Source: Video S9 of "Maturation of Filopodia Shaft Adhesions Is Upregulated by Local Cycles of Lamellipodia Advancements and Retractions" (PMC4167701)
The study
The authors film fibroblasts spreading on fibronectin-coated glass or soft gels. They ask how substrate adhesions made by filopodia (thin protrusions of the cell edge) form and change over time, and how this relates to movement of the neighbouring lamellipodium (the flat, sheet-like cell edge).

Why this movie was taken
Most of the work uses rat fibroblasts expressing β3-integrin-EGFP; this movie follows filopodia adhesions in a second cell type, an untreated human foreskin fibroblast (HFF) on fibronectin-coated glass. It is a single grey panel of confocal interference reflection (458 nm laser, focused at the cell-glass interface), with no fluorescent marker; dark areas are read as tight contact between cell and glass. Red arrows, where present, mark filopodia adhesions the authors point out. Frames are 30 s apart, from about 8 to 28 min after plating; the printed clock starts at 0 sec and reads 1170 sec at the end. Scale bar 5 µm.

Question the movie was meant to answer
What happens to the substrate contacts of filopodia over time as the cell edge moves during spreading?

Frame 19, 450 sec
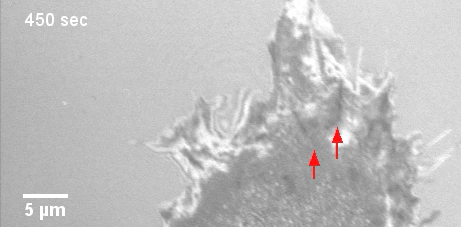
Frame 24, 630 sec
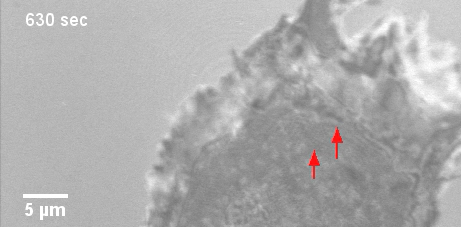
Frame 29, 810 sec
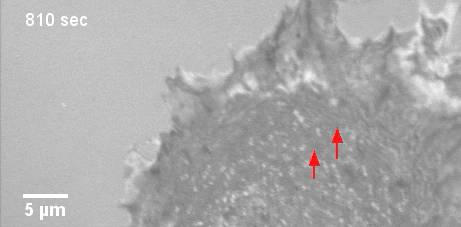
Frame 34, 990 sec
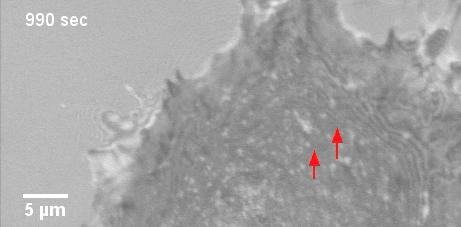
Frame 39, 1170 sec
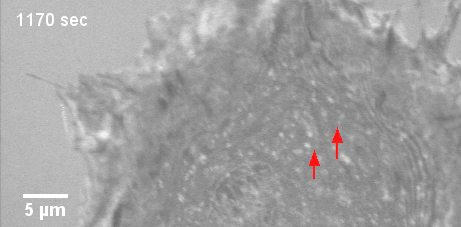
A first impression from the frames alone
An overtaken filopodial contact fades and then darkens again in the same place, suggesting reinforcement long after the edge has left. Seen: the right-shoulder contact is a clear dark streak at 750-780 sec, weakens from 810 sec, is a faint smear or small remnant around 900-1020 sec, then is a compact dark, slightly bent streak again at 1080-1170 sec at nearly the same position. The earlier notes read this as one persisting patch, not a dip and recovery. Curved lines and puncta are sharp at 960-990 sec while the streak is weak, so focus alone does not explain the dip. The curved lines multiply beside its inner end over the same period. Inference: an old adhesion remnant may be re-engaged when contractile arcs reach it, or a new adhesion may nucleate on the old site. Established: adhesions can strengthen under myosin pull. A passive change in nearby membrane height is the main alternative.

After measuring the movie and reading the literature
Overtaken cell contact weakens slightly, then darkens again
In one spreading human fibroblast, one tight contact left behind by the moving edge stayed in place for the rest of the film, weakened slightly for about a minute, then darkened again in a bent shape, for reasons this film cannot show.

The cause cannot be tested here: the film has no adhesion or actin marker and no inhibitor. Everything below concerns one contact in one cell, picked after viewing.

A filopodium on the right shoulder leaves a dark contact at an edge cusp at about 390-420 s. The edge later moves on. The contact is then present in 18 of 18 frames to 1170 s, within about 0.7 µm from 720 s. So it does not vanish and return.

A shallow version of the reported dip is real. The patch brightens at 900-930 s by 1.2-3.1 units, depending on which of four brightness references is used, and darkens again by 3.0-4.9 units at 1110-1170 s. None of 15 non-overlapping control sites brightens as much, though these are mostly bare lamella rather than other contacts. The weak phase is only two images long. Averaged over the full claimed interval, 810-1020 s, it is near zero by three of four references, and by 990-1020 s the patch is already darker than at 720-780 s against glass.

Contrast with the surround falls from 12.9-15.4 to about 9 and ends at 12.3-13.8. Most of the fall is the surround darkening. Most of the rise, against my first reading, is the patch itself darkening. The patch also changes from a straight to a bent streak, so one adhesion being reshaped and a new one forming on the site are both possible. Focus is unlikely to explain it: puncta sharpness is constant.

I favour a persistent adhesion with ordinary fluctuation, about 65%. The source paper's Fig. 2D shows integrin intensity fluctuating in maturing filopodial adhesions, and windows in Video S10 brighten and darken too, though the moving edge contaminates them. Reinforcement by arcs stays possible: nearby curved lines gain contrast over the period, and the paper's fixed cells show former filopodial adhesions tied to circumferential fibres. Proximity is not cause.

The control is mixed. The right-arrowed contact falls in line score but later overlaps the target's values; its darkest pixels stay 73-77% of glass against 67-70% for the target.

Fig. S4C, the only figure of this movie, neither marks nor plots this contact. No opened movie follows an overtaken contact long enough in interference reflection to test repetition. Persistence is ordinary: maturing adhesions elsewhere last about 55 min. What remains new is one unlabelled example of a shallow weakening, re-darkening and bend.

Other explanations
1. Re-engagement or reinforcement when arcs arrive. FOR: net re-darkening, a late bent streak, and band-pass contrast of the nearby curved lines rising from 1.8 to 3.0. AGAINST: full darkness is back by 990-1020 s, then a lighter frame at 1080 s; timing is not tied to any measured arc arrival; no marker. About 15%.

2. New adhesion on or beside the old one. FOR: shape correlation only 0.56-0.69 with the early streak, orientation changed by about 25 degrees, line score at the null level at 960 s. AGAINST: a patch bridges every frame; consecutive correlation 0.61-0.85. About 12%.

3. Passive local membrane height, no adhesion change. FOR: the signal reports closeness only; surround also moves. AGAINST: stationary dark patch from a filopodium base, and no control site shows the same trace (0/15). About 8%.

4. Focus, drift, brightness. Speck drift about 2.5 px; dip holds with four brightness references; puncta sharpness constant. Unlikely.

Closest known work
Nearest opened: PMC4167701 (source). Same: filopodial adhesions kept >10 min, fluctuating integrin intensity, links to circumferential fibres. Left as new: only one live, unlabelled example of a shallow weakening, re-darkening and bending of a contact inside the lamella.

PMC3726642 (opened, passages): adhesions that mature last about 55 min in U2OS, shorter with ROCK inhibition; so persistence is ordinary. No interference reflection.

PMC2535565 (opened, passages): adhesions stationary or slow behind the edge while myosin flows. No fade and return in passages read.

PMC12386929 (opened, passages): myosin and actin inhibitors; nothing in passages read on same-site recovery in untreated cells.

PMC6639384 (abstract only): protein dynamics depend on adhesion location and orientation.

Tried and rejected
Withdrawn: my earlier statement that absolute darkness never dipped beyond scatter; a check contradicts it. Withdrawn as evidence: my claim that an edge pause explains survival. It compares 1 contact with 1 contact, and the edge threshold is unreliable (it misses the 570 s advance and jumps in the arrowed column). By eye the edge stays near the target cusp from 390 to about 540 s, which fits the paper's pausing rule but is untested.

Fixed elliptical mask: trough as late as 1080 s, partly because the patch rotates. Defocus rejected. Checks used glass partly covered by lamella in frames 35-39; checks do not.

Positive control is mixed: the right-arrowed contact's line score falls from 29-35 to 4.3 at 720 s, but returns to 7-10 at 750-900 s, overlapping the target's range, so the filter alone does not cleanly separate lost from kept. Its darkest pixels are 73-77% of glass, versus 67-70% for the target, in all 14 frames.

